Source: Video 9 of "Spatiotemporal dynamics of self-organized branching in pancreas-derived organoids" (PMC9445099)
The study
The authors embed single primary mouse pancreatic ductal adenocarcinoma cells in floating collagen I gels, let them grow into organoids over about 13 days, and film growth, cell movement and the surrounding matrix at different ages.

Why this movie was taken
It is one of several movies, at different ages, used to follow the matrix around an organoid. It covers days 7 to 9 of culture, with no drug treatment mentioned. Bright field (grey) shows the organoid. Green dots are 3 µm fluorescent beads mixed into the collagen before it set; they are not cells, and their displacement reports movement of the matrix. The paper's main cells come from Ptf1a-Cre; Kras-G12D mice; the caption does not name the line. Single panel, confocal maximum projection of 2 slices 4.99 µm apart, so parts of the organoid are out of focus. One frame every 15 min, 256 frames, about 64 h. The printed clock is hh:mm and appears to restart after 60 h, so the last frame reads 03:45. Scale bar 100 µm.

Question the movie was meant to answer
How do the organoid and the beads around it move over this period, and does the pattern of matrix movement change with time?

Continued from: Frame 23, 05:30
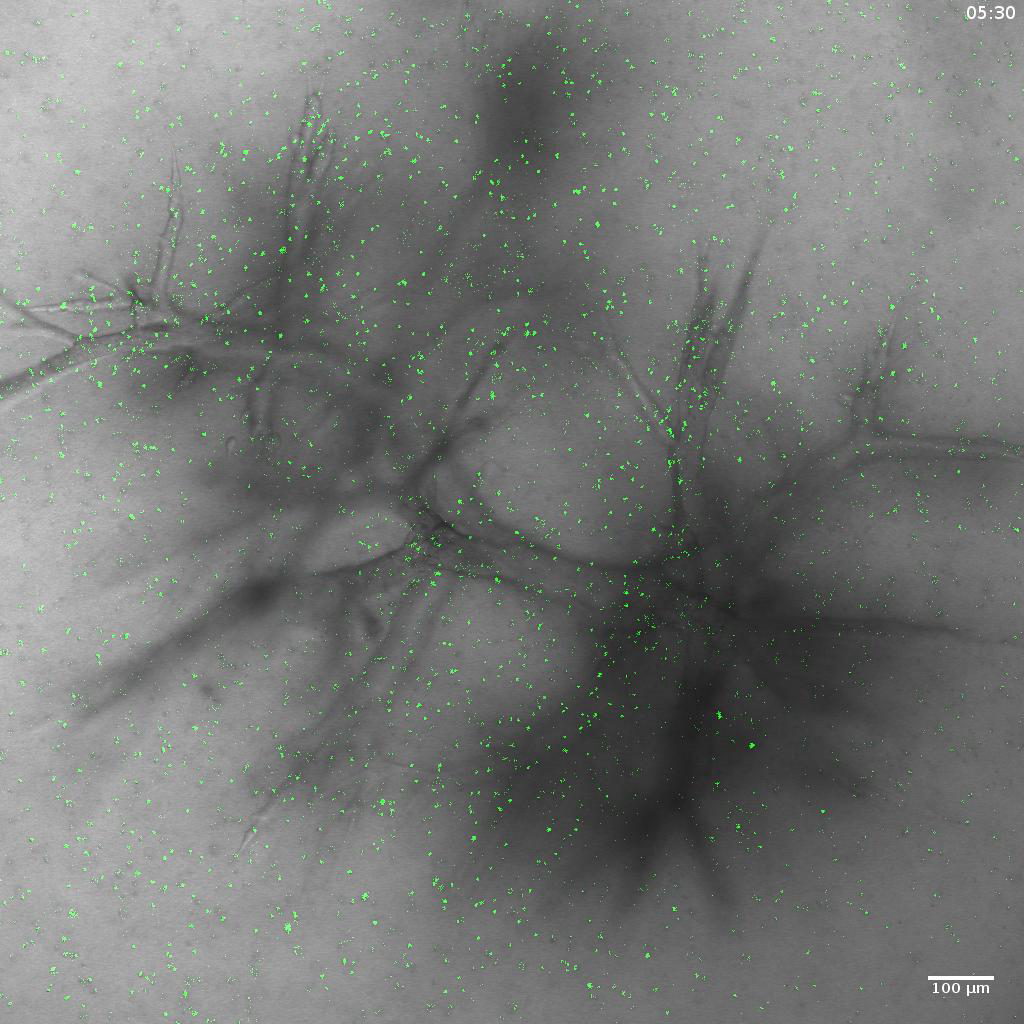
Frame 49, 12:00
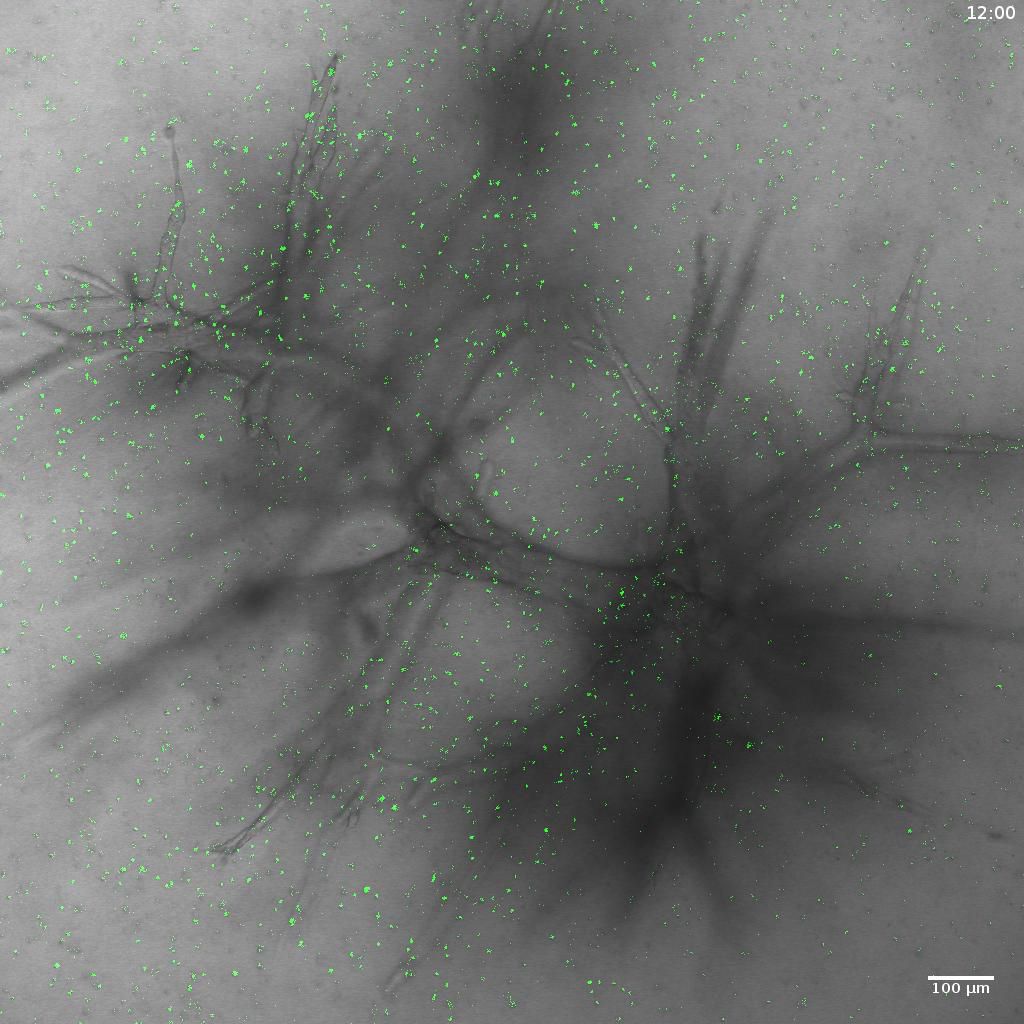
The organoid is now clearly invading: its branches lengthen while the core and network hold their layout. The fine arms above the long side arm gain roughly 35–65 µm, the most distant short arm on the core's other side perhaps 100 µm, and the forked arms below the core about 40 µm. The forked arms are blurred in both frames, so focus alone does not explain the gain, though it still makes individual lengths uncertain. Advance is gradual, around 5–15 µm per hour, which the earlier short intervals could easily have hidden.

Cells at the tips are probably pulling forward along collagen and opening a path, with migration and division behind them supplying cells. One thin arm gains a rounded end, possibly a rounded tip cell.

Bright beads beside the core shift only about 3–5 µm. Some below the network move perhaps 10 µm toward the organoid while beads above it barely move, hinting at weak inward pull, although slight drift remains possible. The branches therefore advance much farther than the surrounding gel moves.

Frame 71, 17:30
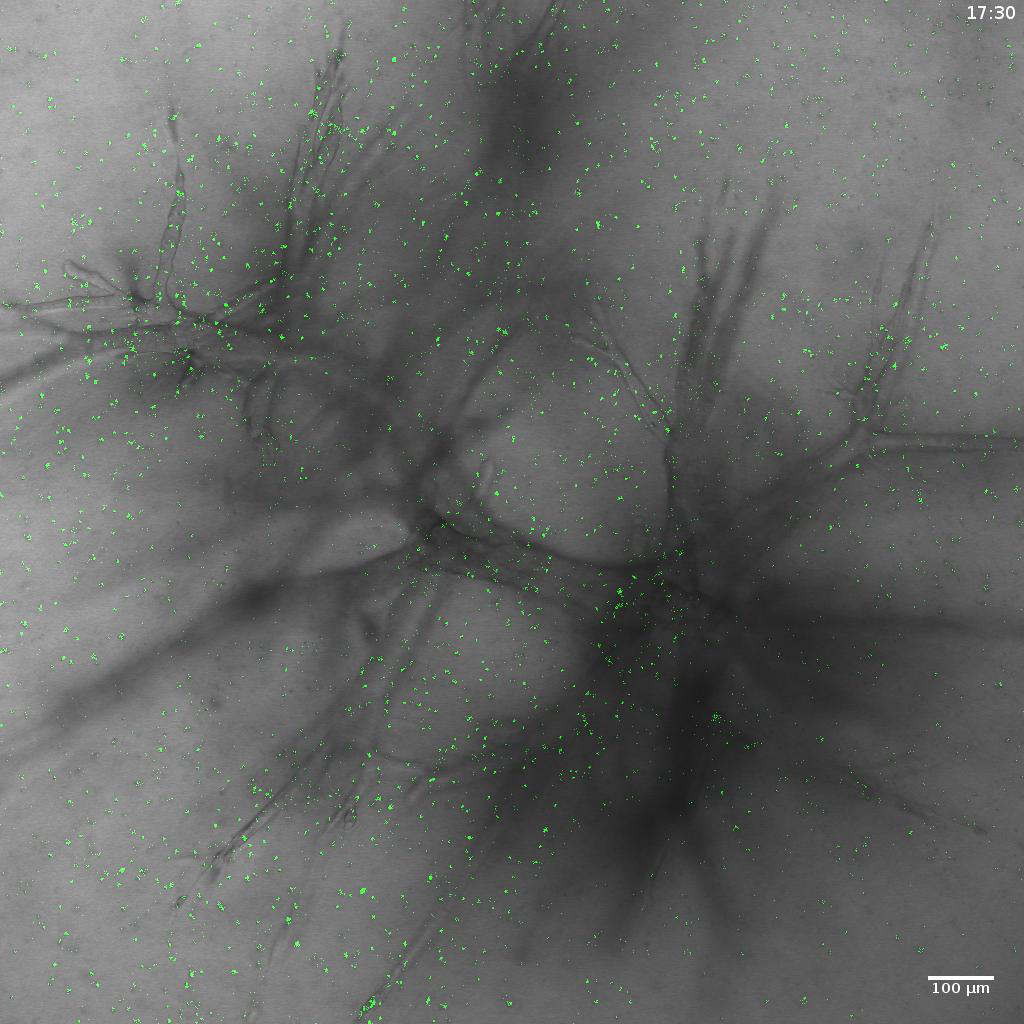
The organoid's invasion continues, led by the branch ends while the core and network stay in place. Several upright arms gain about 35–55 µm in 5.5 hours, including the thin arm that ended in a rounded tip; that rounding has given way to a slimmer end, so it was probably a transient tip-cell shape. Below the network, a previously blunt branch end now sends out two fine processes, one reaching perhaps 100 µm farther. Its tip cells may be starting a new fork, though focus makes the lengths uncertain.

Advance is not uniform: a finger on the long side arm becomes blunter and slightly shorter, and the distant short arm beyond the core gains no clear length. Its earlier 100 µm gain may have included a separate object near its tip.

Distinct beads near the core and below the network shift only about 2–6 µm, without clear inward flow, so the earlier hint of pulling is not strengthened. The cells are probably threading through the collagen, with local traction or proteolysis too confined for these beads to resolve.

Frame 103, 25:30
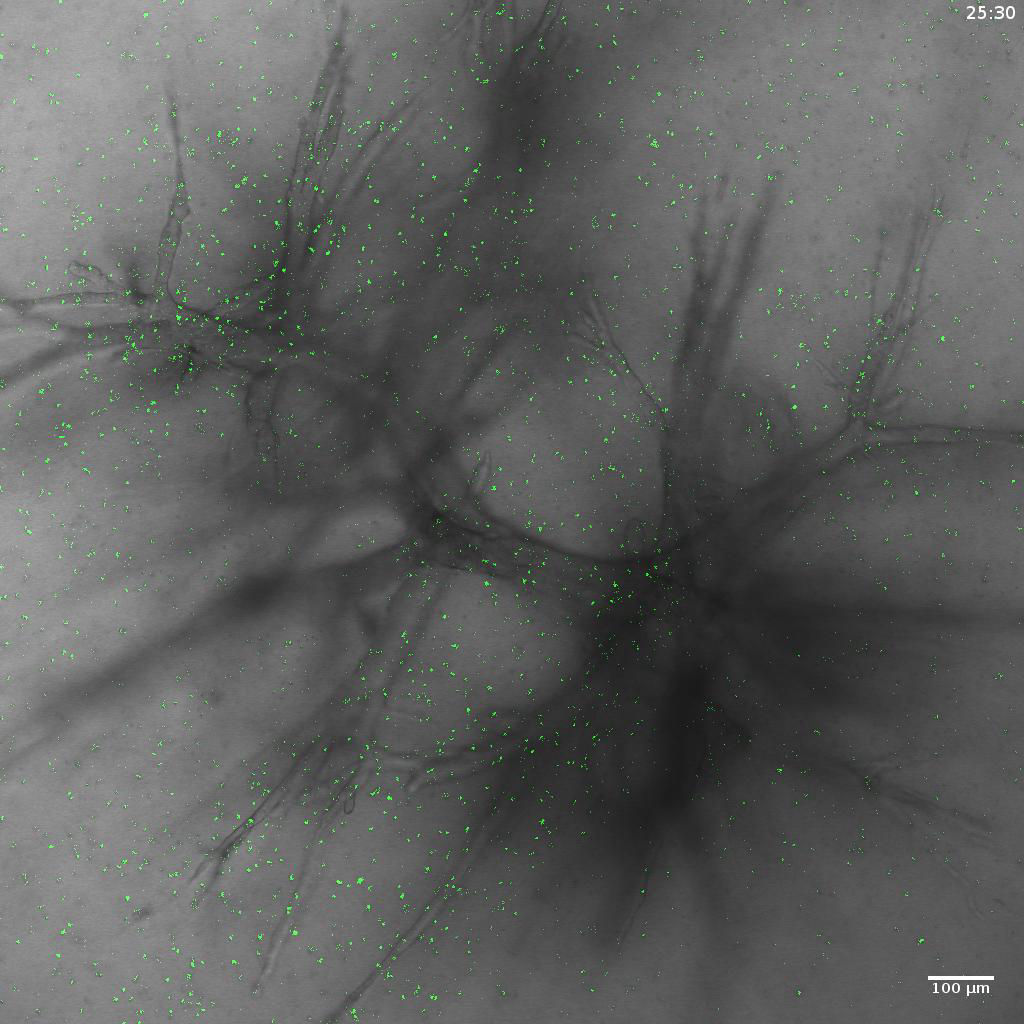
The organoid keeps invading, but it has also begun to draw its collagen together. Most of the gel shares a shift of about 7 µm toward the upright arm tips, yet the movement is uneven: beads below the network and below the core creep about 10–16 µm, those among the branches and beyond the arms only about 4–8 µm. With the shared part removed, the gel shortens by roughly 0.6–0.7% along both axes over eight hours. Tilt or stage drift does not explain convergence on two axes, so it strengthens the earlier hint of inward pull; the cells probably do this through actomyosin traction on collagen.

On the core's other side, the branch point bearing several upright arms moves about 15–20 µm in the direction those arms point, somewhat more than the gel around it. The arm cells may be pulling on their own branch point. The longest arm gains about 45 µm at its tip, so perhaps 25–30 µm is true lengthening. Short, fine processes now fan out around that branch point, perhaps new side protrusions, although focus affects their visibility.

Elsewhere, the thin upright arm gains about 25 µm and a finger inside the network perhaps 45 µm. Two processes below the network sharpen along much of their length, so their growth cannot be measured.

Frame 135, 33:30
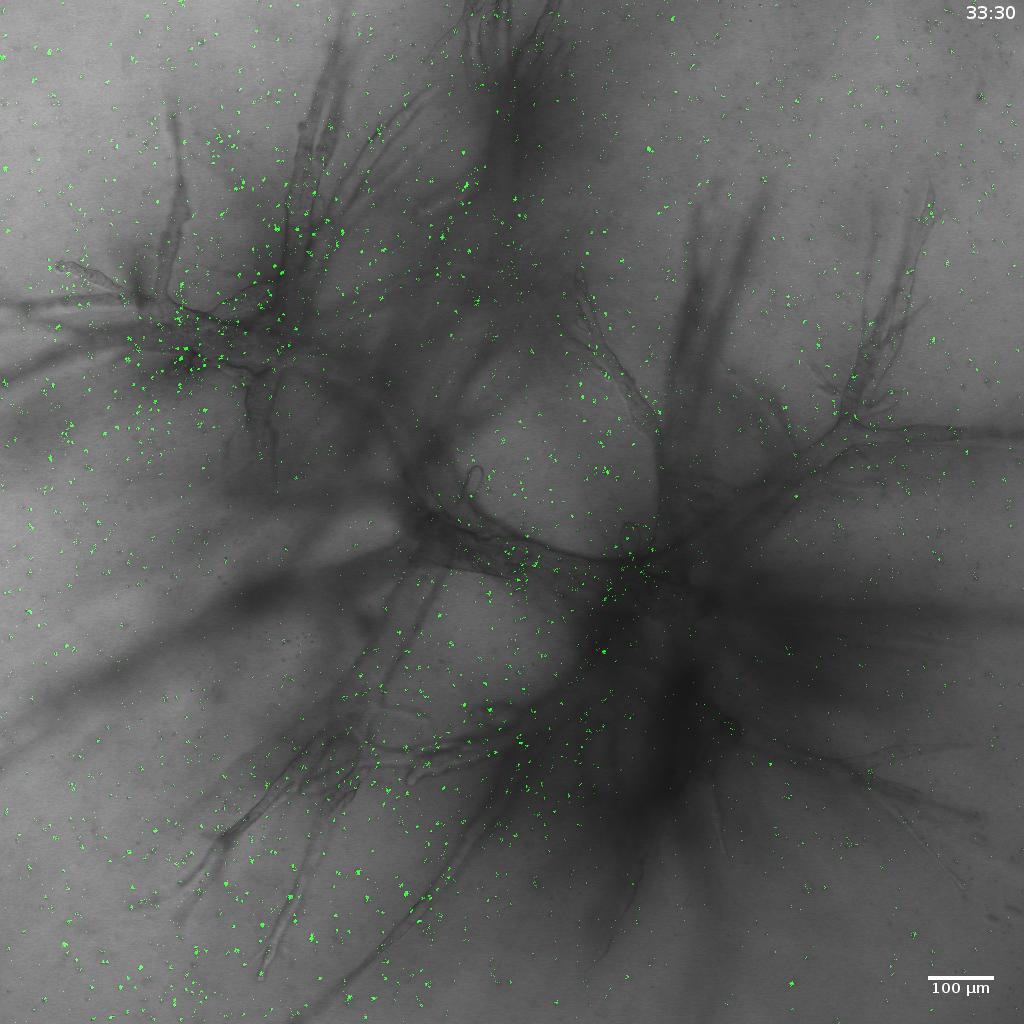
The organoid now draws its collagen inward from several sides, at a rate that rises during this interval. The gel loses about 0.2% of its area per hour at the start, about 0.3% from around 26:00 and about 0.4% from 31:00. Over the eight hours, beads beyond the upright arm tips move about 8–10 µm back toward the core, while those below the network and below the core move roughly 10–17 µm the opposite way. On the core's other side, beads and the arm-bearing branch point also shift about 8–18 µm toward the network, whose dark node barely moves. Uniform drift cannot produce this convergence. Cells are probably shortening the gel through actomyosin pulling on collagen; whether it would spring back is unknown.

The branch point's gradual inward movement weakens the earlier idea that its arms were dragging it outward. Those arms gain little length relative to their base. Invasion continues unevenly: a forked process below the core gains perhaps 45 µm and a finger on the long side arm about 25 µm, while the finger inside the network becomes shorter and rounded, suggesting its tip cells have partly withdrawn.

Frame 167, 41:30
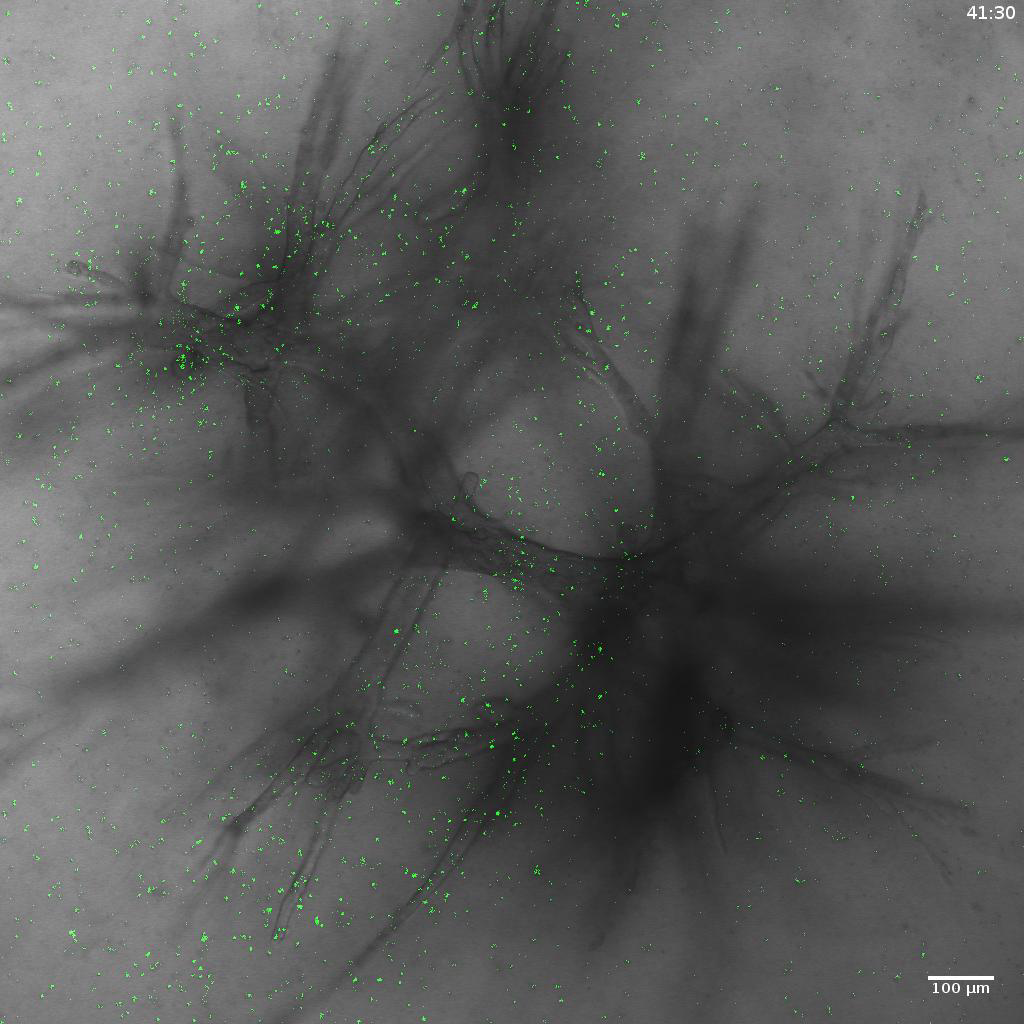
The organoid's contraction of its collagen has strengthened slightly and now overrides branch advance. Over eight hours, beads below the network move about 16–24 µm toward it, while gel beyond the upright arms comes back about 6–12 µm. The arm-bearing branch point across the core moves in another 15 µm and the side arm's end about 20 µm, both toward the interior, where the network's node shifts far less. Convergence from all sides makes tilt or drift unlikely as the main cause. Cells are probably shortening the network by actomyosin contraction and hauling in collagen attached to it.

The forked branch below the network is carried inward steadily, about 25 µm, keeping its shape. Its longer neighbour ends about 60 µm nearer the organoid with a blunt tip. Beads there move only about 22 µm, so its leading cells have probably withdrawn as well, though focus could hide a finer tip. No arm clearly lengthens.

Branches also begin to thicken. The forked arm on the core's far side widens from about 27 to 36 µm and absorbs about 40% more light across its width, which blur alone should not cause. Cells probably gather behind tips that no longer advance.

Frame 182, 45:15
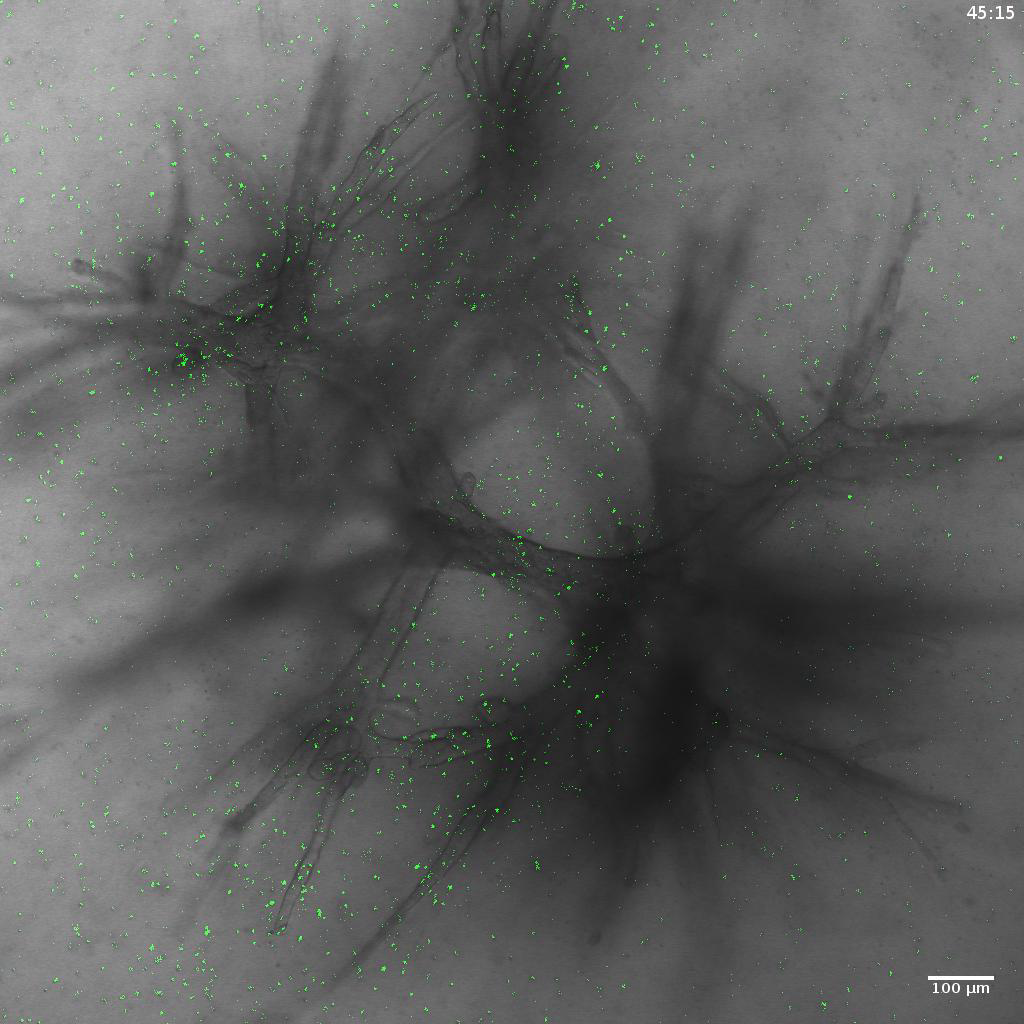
The organoid keeps contracting its collagen steadily, at about the pace of the previous eight hours. In under four hours, beads beyond the forked branch below the network move about 7–15 µm toward it, gel at the opposite flank shifts a few micrometres inward, and the arm with the bulbous end is drawn in about 10 µm. Bead groups deep among the branches barely move. Displacement that grows toward the edge fits cells shortening the structure and hauling in attached gel, rather than drift.

The forked branch and its blunt-tipped neighbour now move in by no more than nearby beads, so they are being carried and the neighbour's withdrawal has not continued. No arm clearly advances against the inward flow.

Where that fork begins, broad rounded outlines that were faint at the start of the interval now stand out beside the slimmer fingers. The cells are probably forming bulging buds, although nearby edges sharpened too. The forked arm on the core's far side also goes on thickening, absorbing about a quarter more light across its width. In these organoids, branches that stop extending lose their pointed tips, retract and round into bud-like ends (PMC11269295).

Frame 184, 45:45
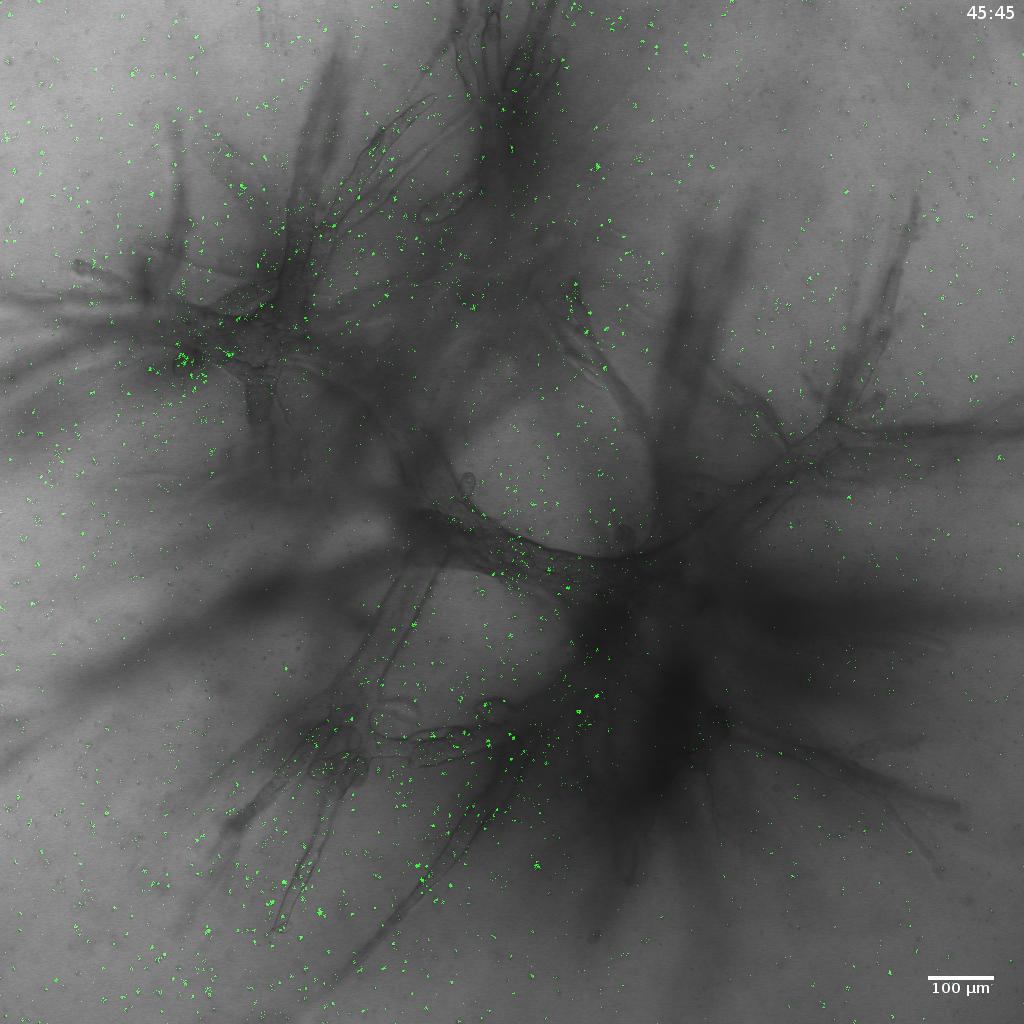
The organoid is still contracting its collagen, slowly enough that no single bead shows it within half an hour. Distinct beads beside the core, near the long side arm and beyond the forked branch below the network hold position to within about 2–3 µm. Taken together, however, some 500 beads show the gel shortening by about 0.1% along each axis, the same rate as over the preceding hours. Beads beyond the forked branch come in by about 0.5–1 µm on average. Traction has neither paused nor suddenly strengthened, and nothing recoils.

The branches keep their reach, and the arm with the bulbous end is unchanged. The broad rounded outlines at the base of the fork remain in place as focus shifts slightly, while strands of the upper arms sharpen and many beads change brightness. Their persistence supports the earlier suggestion that cells are forming bulging buds there.

